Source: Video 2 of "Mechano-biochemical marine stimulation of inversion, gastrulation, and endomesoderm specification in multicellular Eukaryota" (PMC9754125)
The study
The authors expose two marine organisms, embryos of the sea anemone Nematostella vectensis and colonies of the choanoflagellate Choanoeca flexa, to gentle oscillating water flow that mimics shoreline waves, and test how their cell sheets respond.

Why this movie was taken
It shows C. flexa after stimulation, for comparison with unstimulated colonies. C. flexa forms open, curved sheets of cells held together by their collar microvilli; each cell has a flagellum. Cultures were shaken in flasks for 2 min at 105 rpm, with rotation reversing every 2.5 s. They contained only bacteria that cannot make retinal, to remove the colonies' light response. No ML7 (the drug used elsewhere to inhibit myosin II) is mentioned for this movie. Imaging is transmitted light on an inverted microscope, greyscale, single view, with no fluorescent marker. According to the caption, the colony is attached to the substrate at one point, which keeps it in the field. Frame interval and scale are not given.

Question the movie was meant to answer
After flow stimulation, what is the shape of the sheet, on which side are the flagella, and does the colony move?

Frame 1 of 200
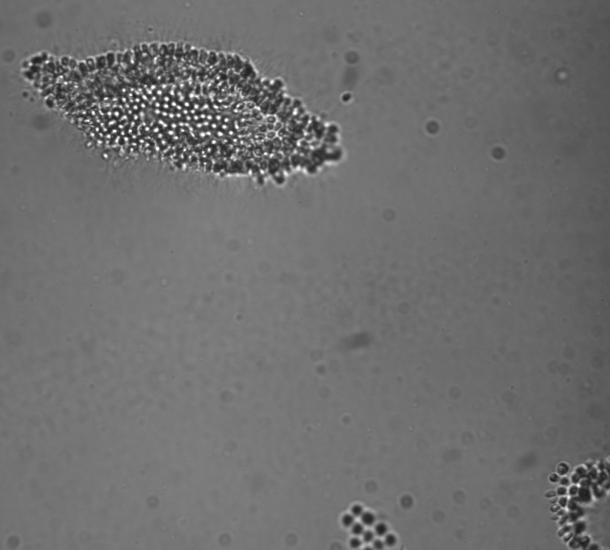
The large colony already appears to be in the inverted, flagella-out state, because fine hairs, most likely flagella, fringe its outer margin on both long sides. It is a single layer of choanoflagellates, each with a cell body, one flagellum and a surrounding collar of actin-filled microvilli, and neighbouring cells are joined collar to collar. The sheet's curvature therefore depends on collar geometry. In earlier work on light-to-dark responses, relaxed C. flexa keeps its flagella inside the cup and feeds well but swims slowly; actomyosin contraction at the apical end of each cell then opens the collars into wider cones and bends the sheet the other way, turning the flagella outward for swimming. Because the bacteria here cannot make retinal, the light route is removed, and the test is whether flow alone can drive the same switch.

The colony is elongated, with tightly packed cells: those seen end-on form a regular lattice of bright points as their bodies refract light, while rim cells lie side-on, consistent with a strongly curved sheet. A small raft of cells and part of another curved colony lie nearby. One still frame cannot show flagellar beating or movement, nor that flow caused this shape.

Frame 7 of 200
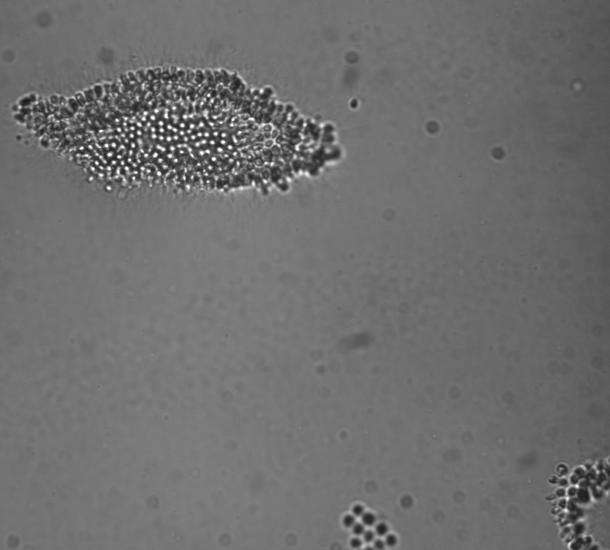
The colony is moving under its own power. The whole sheet swings about its substrate-side end, which stays in place and is probably the attachment point, while the free end sweeps steadily through roughly 8 degrees. The small raft and the neighbouring colony hold their positions, so neither stage drift nor a general current explains the swing; the likely source is flagellar thrust from the outer surface. Choanoflagellate flagella are known to push water away from the cell body, so a flagellum facing outward pushes its cell toward the colony's interior. Forces on opposite sides partly cancel, and any imbalance would turn a tethered sheet instead of carrying it away.

The cells keep their places in the lattice and the sheet keeps its length, so it turns almost as a rigid body, with collar contacts transmitting force between cells. I see no change in curvature, and hairs still fringe both long margins, supporting the flagella-out reading. Individual beats are not resolved.

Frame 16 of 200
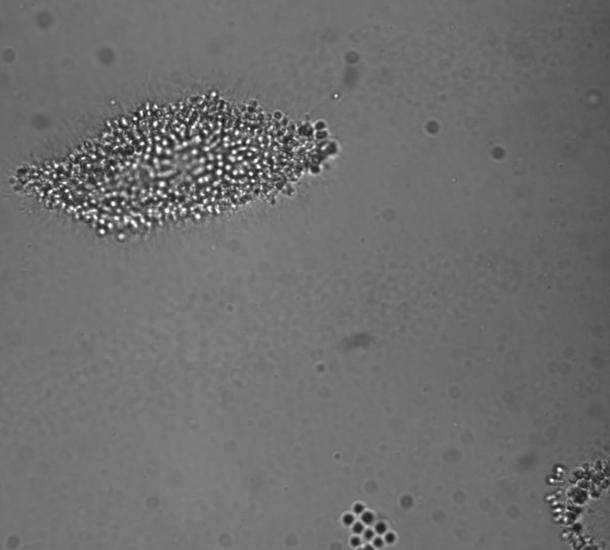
The tethered colony keeps turning in the same direction at a nearly constant rate, its free end sweeping a further 14 degrees or so while the presumed attachment end stays almost fixed. The small raft holds its position, so the flagella probably still supply the torque. Motion this steady fits sustained, unbalanced thrust from many flagella better than a single recoil or contraction. A small particle just off the anchored end shifts sideways by about the amount expected if it circled the tether with the colony, and keeps its distance from the sheet. It is therefore either held to the colony or carried in water that turns with it, not drawn in.

The sheet's curvature shows no clear change: its length is kept, and the abrupt change in the cells' appearance is a focus shift, since the neighbouring colony alters at the same moment. That shift is informative, because central cells blur while cells along the long margins sharpen, so the sheet occupies different heights, as a curved sheet should. Flagella-like hairs still project from both long margins at this new level, strengthening the flagella-out reading, though individual beats remain unresolved.

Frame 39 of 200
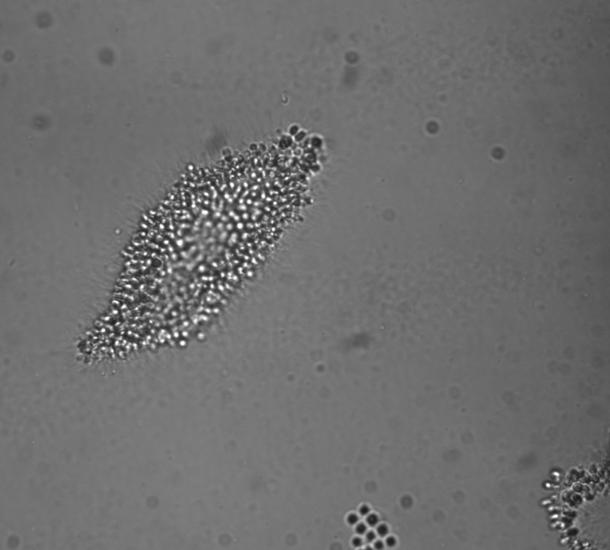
The colony is still swimming against its tether. It has turned a further 35 degrees or so in the same direction, at a rate similar to or slightly faster than before, so its flagella have probably driven it without rest since the start. The free end traces an arc around a point just inside the opposite end, within the cluster of larger, darker cells, which narrows down where the sheet is attached.

The cells of both long margins rotate together and the sheet keeps its length and outline, so the colony moves without visible bending, and the inverted curvature is held as a stable posture. That would fit sustained tension at the cells' apical ends, though nothing here shows actomyosin directly.

Flagella-like hairs still fringe both flanks and look more prominent on the trailing one. Since outward-facing flagella push their cells inward, stronger net thrust from that flank could explain the turn. A small particle just off that flank travels with it, perhaps caught among the flagella.

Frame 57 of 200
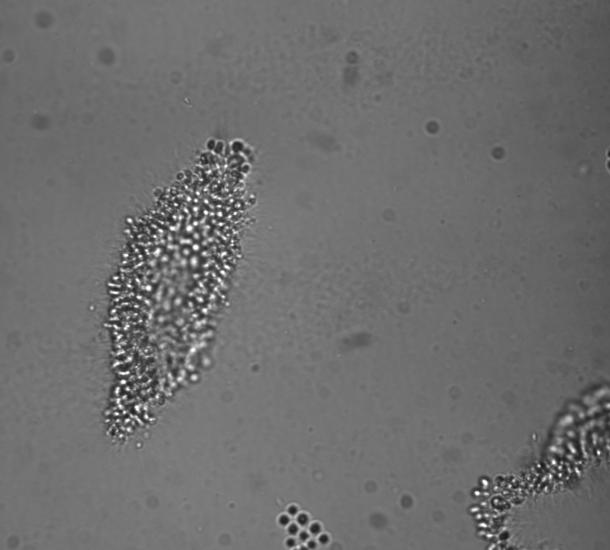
The colony keeps swimming against its tether, so the flagella have probably not paused. Relative to the small raft, which reveals a stage adjustment, the anchor end stays near its place while the free end sweeps a further 24 degrees or so in the same direction. That is about 1.3 degrees per frame, somewhat slower than the 1.6 before, so net torque may have eased or resistance risen.

The colony may also be rolling slightly about its long axis. Its trailing flank now shows a wider band of sharp, crowded cells, while cells on the leading margin near the free end blur, although the raft stays equally crisp. Thrust unbalanced in height as well as sideways could tilt it. The sheet keeps its length and hairs still fringe its outer margins, so I read the slight apparent narrowing as tilt rather than a change in curvature.

More of the neighbouring colony is now in view, and faint hairs seem to line its concave side. If those are flagella, that colony may be in the flagella-in state, suggesting that colonies in this culture differ in response or in relaxation since stimulation.

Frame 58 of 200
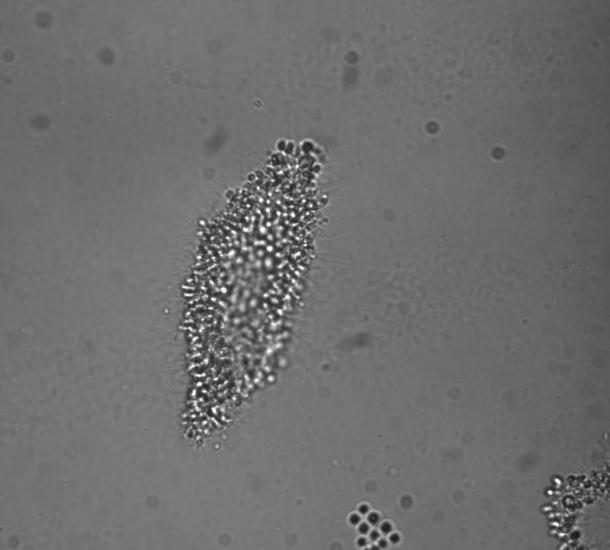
The colony has not broken free or darted: the raft, the neighbouring colony and the large colony all jump sideways together, so this is a stage move. Measured against the raft, the anchored end stays put and the free end advances only about 1.5 degrees in the same direction as before. That is close to the average turn per frame over the preceding stretch, so flagellar thrust probably continued without a burst or pause.

The sheet's cells keep their arrangement, with the same band of sharp, crowded cells along the trailing flank and blurred cells in the centre and near the leading free end. The inverted curvature therefore holds over this step, and hairs, probably flagella, still fringe both outer margins. The small particle keeps its place beside the trailing flank, which fits its being held there, but one frame cannot show how.

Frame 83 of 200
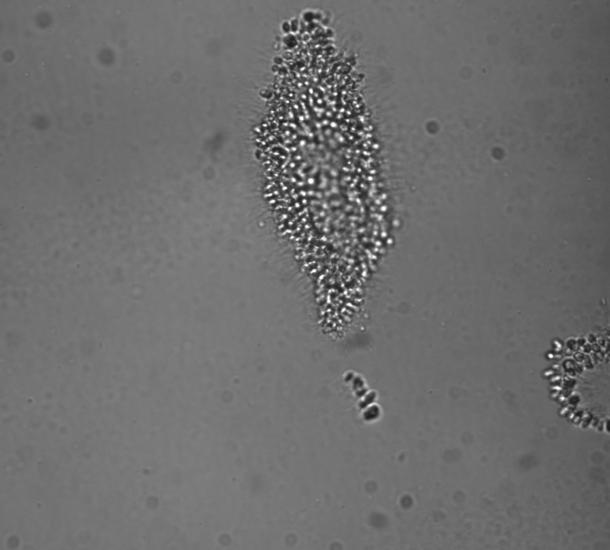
The large colony's flagella are probably still driving it around its tether, but it now turns more slowly than at the start. Measured against the neighbouring colony, which compensates for another stage move, the free end sweeps about 27 degrees further in the same direction, or roughly 1.1 degrees per frame compared with 1.6 early in the movie. Net torque may be falling, or drag or the tether may be resisting more. The anchored end shifts only slightly. The sheet keeps its length, and flagella-like hairs now fringe both flanks clearly, so the inverted posture persists. Cells along the leading margin also come into sharper view, perhaps because the sheet is tilting.

The small raft, steady at first, turns from a face-on lattice to a row about one cell thick, showing that it is a nearly flat monolayer. The free end is approaching it, so flow from the large colony could have tipped it, but the raft's own flagella could too.

The neighbouring colony shows more of its curved profile, with hairs on the concave side and none evident outside. This strengthens the flagella-in reading, so inversion does not appear uniform across the culture.

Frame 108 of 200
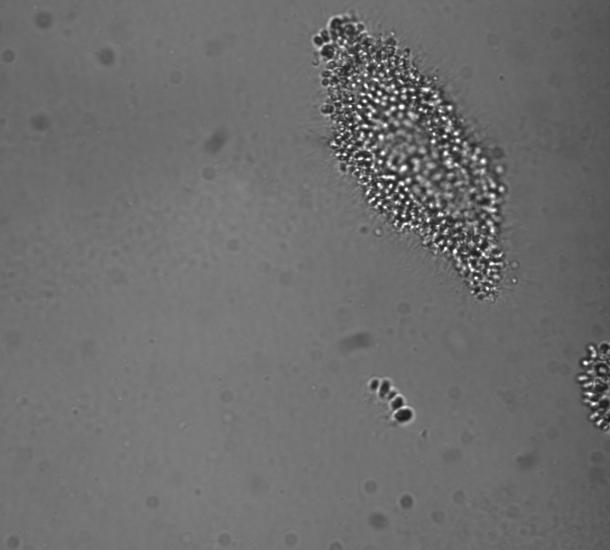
The tethered colony keeps turning in the same direction, its free end sweeping about 25 degrees further and bringing the total to more than a third of a full turn. The motion is far from steady: the colony nearly stops as its free end passes the small raft, creeping at about 0.3 degrees per frame between frames 89 and 93, then speeds up more than fivefold to nearly 2 degrees per frame. Net flagellar torque may fluctuate, or drag near the raft or substrate may have changed; the frames cannot separate these. Continuous thrust therefore does not guarantee continuous turning.

The free end clears the raft without visible contact. The raft stays edge-on and hardly turns until the colony speeds up, then turns about 6 degrees in the same sense. That timing fits stirring by the colony's flow, though the raft's own flagella could also act.

The colony keeps its outline and almost its length, hairs still fringe its margins, and the particle still travels beside the trailing flank. The inverted, flagella-out posture therefore persists through both near-stop and fast movement, with no sign of relaxation. Another stage move carries most of the neighbouring colony out of view.

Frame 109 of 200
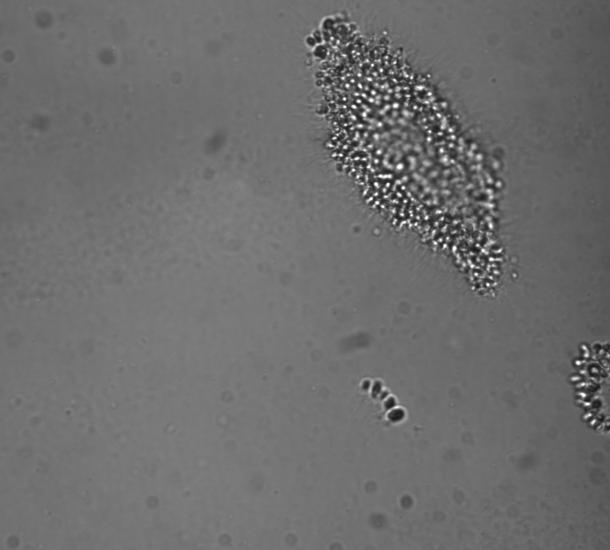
The tethered colony keeps swimming around its attachment without breaking free. The anchored end, the small raft and the neighbouring colony all shift sideways together, which is another stage move. Measured against the raft, the free end advances about 2 degrees in the same direction, matching the fast pace of the last few frames. The faster phase that followed the near-stop by the raft therefore continues, probably because net flagellar torque is higher or drag is lower, though one step cannot say which.

The raft seems to turn slightly in the same sense, by 1 to 2 degrees, about the pace it has kept since the colony sped up. That fits stirring by the colony's flow, but the step is near the limit of what can be measured.

The large sheet keeps its length and cell arrangement, with hairs, probably flagella, along both flanks, so the inverted curvature holds. Small particles beside the trailing flank and near the free tip move with it. By contrast, the visible convex rim of the neighbouring colony shows rounded cell bodies and no evident hairs, still compatible with flagella-in.

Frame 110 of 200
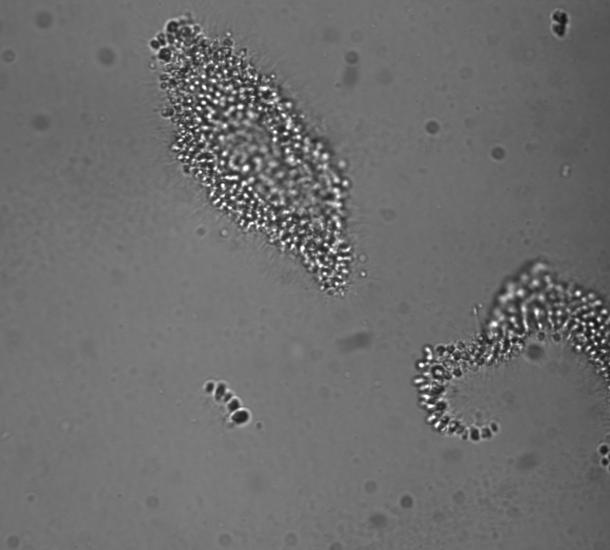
The large colony is still being driven around its tether, probably by its flagella. The anchored cluster of larger, darker cells, the raft and the neighbouring colony all shift together, marking another stage move. Measured against the raft, the anchor stays put and the free end advances about 1 degree in the same direction. That is clearly less than the nearly 2 degrees per frame of the preceding steps, so the fast phase seems to be ending, through less net thrust or more resistance, although one step cannot show it will last. The cells keep their arrangement and flagella-like hairs still fringe both flanks, so the flagella-out curvature holds.

The stage move also brings much more of the neighbouring colony back into view. Its sheet curls into a hook and, near the free edge, appears as a single row of cells. Faint hairs point into the hollow, while the convex side of the hook shows rounded cell bodies and no evident hairs, which supports the flagella-in reading there. Colonies in this culture therefore appear to differ in state, but whether this one never inverted or has already relaxed cannot be told.

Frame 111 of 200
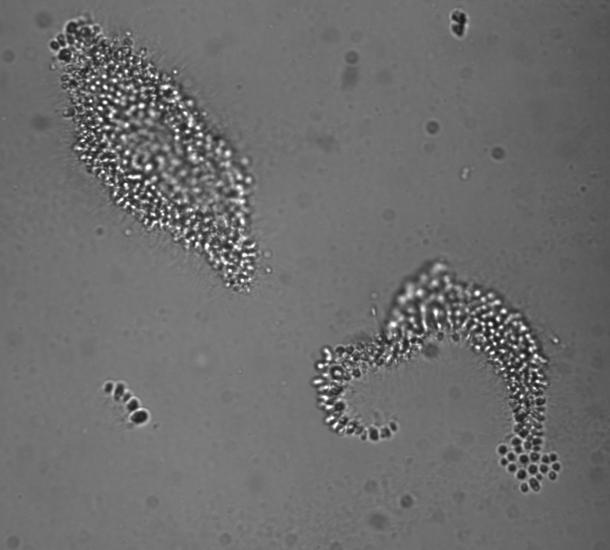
The large colony's flagella are probably still driving it around its tether: after correction for another stage move, using the raft, the anchor stays put and the free end advances about 1 degree in the same direction. Its cells keep their arrangement and flagella-like hairs still line both flanks, so the inverted posture holds.

The stage move brings nearly the whole neighbouring colony into view, as a deep, open horseshoe. Its inner face carries a faint fringe across much of the arc and the outer face of the hook shows only rounded cell bodies, so the flagella-in reading now covers more of this sheet. The limb leading to the far end is less clear, because fine hairs also project from its outer edge; that part may be seen obliquely or be twisted. The colony does not measurably move relative to the raft in this step. That fits the slow swimming known for flagella-in colonies, but it could also be attached. At its far end the monolayer turns face-on, with well-spaced dark cells resembling those at the large colony's anchor; perhaps this patch lies against the substrate.

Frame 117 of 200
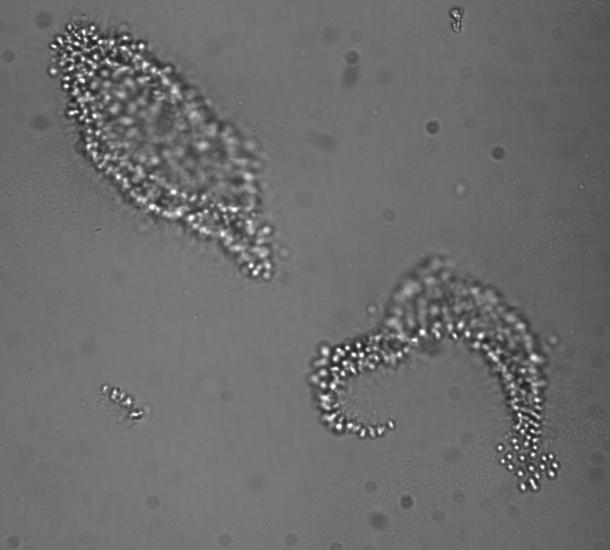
The large colony keeps circling its attachment. Measured against the raft, its free end advances another 5 degrees or so, slightly under 1 degree per frame, with length and cell arrangement unchanged, so flagellar thrust probably continues and the curvature holds.

The abrupt change in cell appearance is refocusing, since the raft and neighbouring colony change with it. It corrects an earlier reading: the anchor's "larger, darker" cells become small bright points like the rest, so they need not be a distinct kind of cell. The raft and the neighbour's face-on patch switch the same way, so all three probably lie at similar heights, which would fit contact with the substrate.

At this level the anchored end and trailing flank are sharp while the centre and leading margin blur, supporting a deeply curved, tilted sheet. The flank hairs fade with focus, so this frame adds little on flagellar side. The neighbour neither moves nor uncurls, and faint hairs still enter its hollow.

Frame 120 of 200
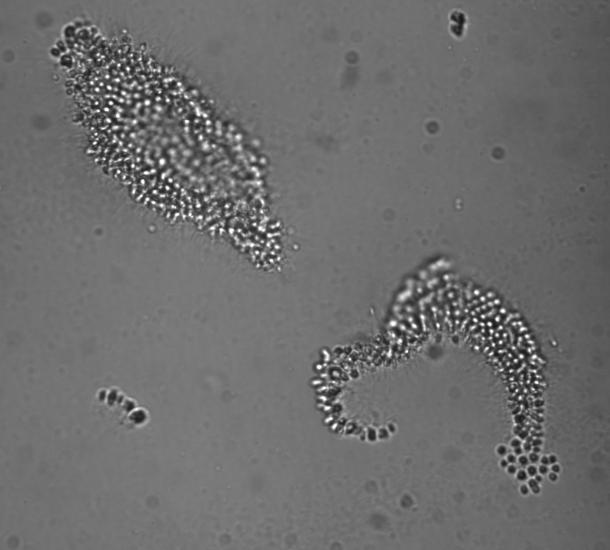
The large colony keeps turning about its attachment at the familiar rate, its free end advancing another 3 degrees or so over three frames. Sustained flagellar thrust remains the likely cause, and neither its length nor its curvature visibly changes.

Refocusing brings the fine hairs back along both outer flanks, so their fading in the last note was optical and the flagella-out posture has persisted. Only a small cluster of cells at the anchored end now turns dark and rounded, like the raft and the neighbour's face-on patch, while most of the large sheet stays bright. This fits attachment through a few cells near the substrate, with the rest of the sheet at other heights and free to swing.

The neighbouring colony holds its horseshoe, and hairs now line its hollow more clearly. The hook's outer side stays bare, but a thinner fringe of hairs also lies along the outside of the limb leading to the patch. The contrast between an inverted, moving colony and a mainly flagella-in, nearly still one therefore holds best for the hook and arc, and possible attachment of the neighbour weakens the comparison of motility.

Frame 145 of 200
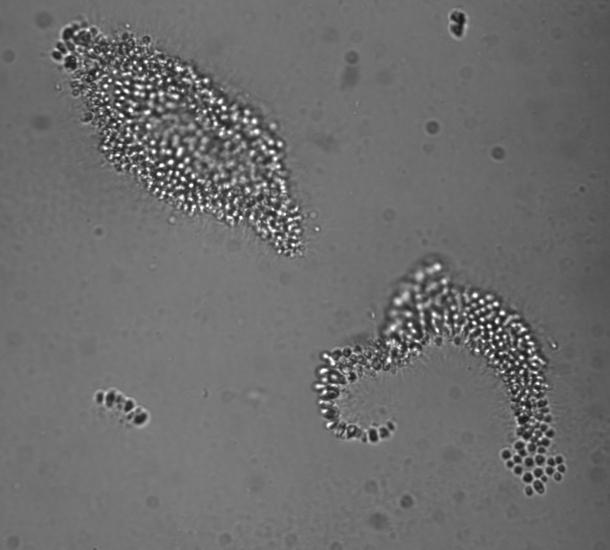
The large colony stops circling its tether without leaving its inverted posture, and its flagella do not appear to stop with it. The free end first gains roughly 5 degrees by frame 128, then holds the same angle through frame 145. The raft and the anchor stay in place, so the stall is real. The raft had been turning slowly in the same sense and now also stops, which would fit weaker stirring, though the free end has also moved away from it.

The sheet keeps its length and outline. Along both outer flanks the hairs still change from frame to frame, well above open water and about as much as while the colony was turning, whereas no such flicker surrounds the raft's cells. The hairs are therefore probably beating flagella, and neither relaxation to flagella-in nor a general halt of beating explains the stop. More likely thrust on opposite flanks balances or the tether resists; weaker beating cannot be excluded, because beat rate and force are unresolved.

The neighbouring colony keeps its horseshoe. Similar flicker fills its hollow and is absent outside the hook, though it also appears outside the limb near the patch. Its face-on patch shifts by about half a cell width, so that patch may be less firmly attached than I supposed.

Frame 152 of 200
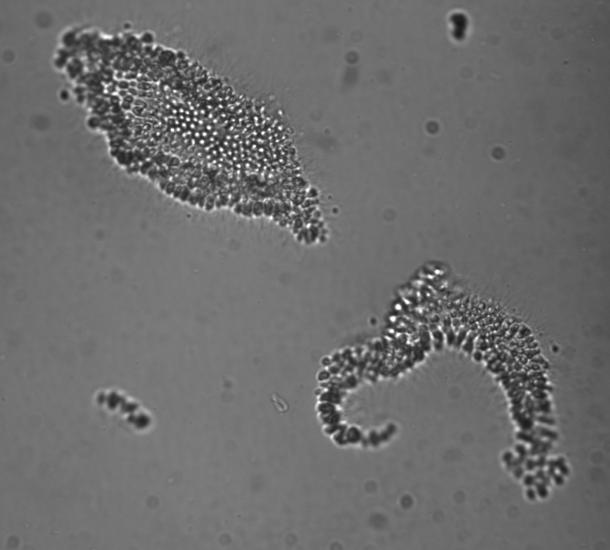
The large colony starts turning again after its stall. Its anchor end stays put and its free end advances about 5 degrees in the original direction, gradually over these frames and at nearly the rate seen just before the stall. The stop was therefore a pause, which weakens the idea that the tether had reached a fixed twisting limit; fluctuating flagellar thrust or a shifting balance between flanks fits better. The sheet keeps its length, so it restarts without visibly reshaping.

Refocusing, which alters every object at once, now brings the central cells into a crisp lattice of bright points while the margins turn dark and soft. The centre thus lies at a different height from the rim, more direct evidence for a domed monolayer. Hairs remain on the outer margins, clearest on the leading flank.

The neighbour keeps its horseshoe and hair-lined hollow. At this focus the faint hairs along its convex side extend from the limb up onto the arc, so part of that sheet may be twisted or mixed in orientation.

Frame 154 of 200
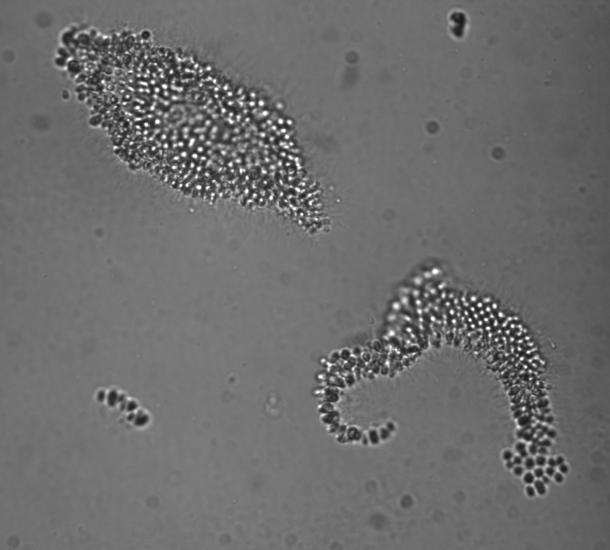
The large colony keeps turning after its pause: its anchor end stays put and its free end advances about another 1 to 2 degrees in the original direction, close to the long-run rate, so flagellar thrust has probably resumed. The particle near the trailing flank still travels with it.

The sheet shows its shape more directly as focus is changed. Cells at the centre show bright points first, then blur as the bright lattice spreads outward to both margins, while the raft and the neighbour's face-on patch become crisp and dark. Height therefore changes continuously from centre to rim, as in a domed monolayer rather than a flat or crumpled one. The order places the rim between the centre and the raft; if the raft rests on the substrate, the dome bulges away from it. Flagella-like hairs still fringe both outer flanks, so the inverted posture persists.

The neighbour keeps its horseshoe and hair-lined hollow. Its upper part is at a different height from the face-on patch, so the sheet probably rises from there.

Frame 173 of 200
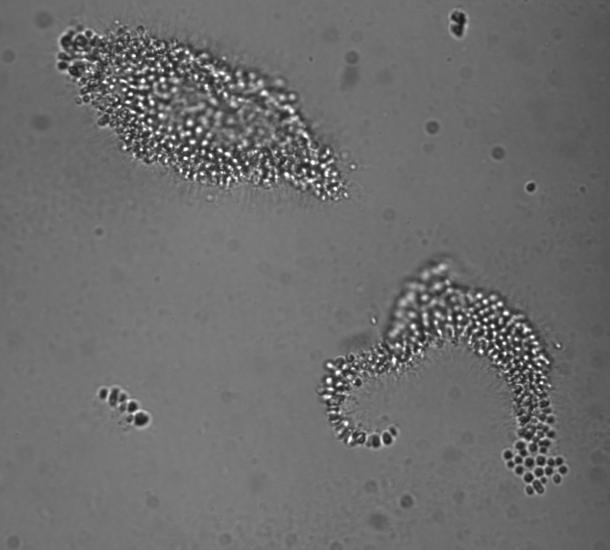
The large colony keeps turning about its tether, but more slowly: its free end advances about 7 degrees in the original direction over 19 frames, less than half the long-run rate, while its anchor, the raft and the debris hold still. The near-full pace I reported just after the pause was therefore not sustained. At this scale water viscosity outweighs inertia, so the colony cannot coast. Continued turning needs continued torque, probably from the flagella, and slowing means less net torque, more drag or greater resistance at the tether.

Flagella-like hairs stand out along both outer flanks, forming a combed fringe roughly perpendicular to the trailing one, even as the turn slows. Flagella can thus remain outside while yielding little net rotation, probably because thrust from opposite sides nearly cancels. The sheet keeps its outline, and its centre and rim still focus at different heights, so the dome shows no sign of relaxing.

The neighbour keeps its horseshoe and hair-lined hollow without clear movement.

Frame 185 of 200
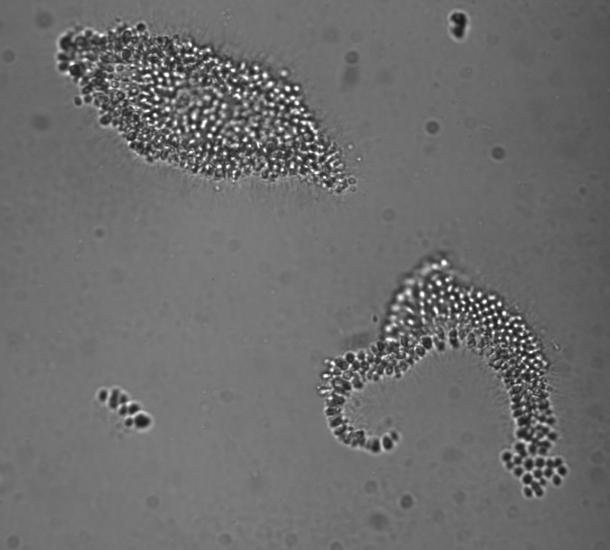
The tethered colony is turning more slowly still. Its free end advances only about 3 degrees in the original direction over 12 frames, less than a quarter of its early rate, while the anchor and raft hold nearly still. The advance is a small, gradual creep, so the flagella probably still supply some net torque. The hairs along its flanks keep changing between frames about as much as during faster turning, so a general stop in beating is unlikely; better-balanced flanks, a more resistant tether or weaker strokes remain possible.

Flagella-like hairs remain on both outer flanks and the sheet keeps its length, so the slowdown still comes without relaxation to flagella-in. The particles beside the trailing flank and free tip move with the sheet. Refocusing sharpens dark rim cells while the centre stays as bright points, again fitting a dome.

In the neighbouring colony, the same refocusing resolves cells along the inner edge side-on, with their long axes and hairs pointing into the hollow, which supports flagella-in there. A small dark body rushes past it on a curved path and leaves within about three frames. With the other objects still, that curve points to a free swimmer rather than a particle in a current, and the sheet is not visibly deflected.

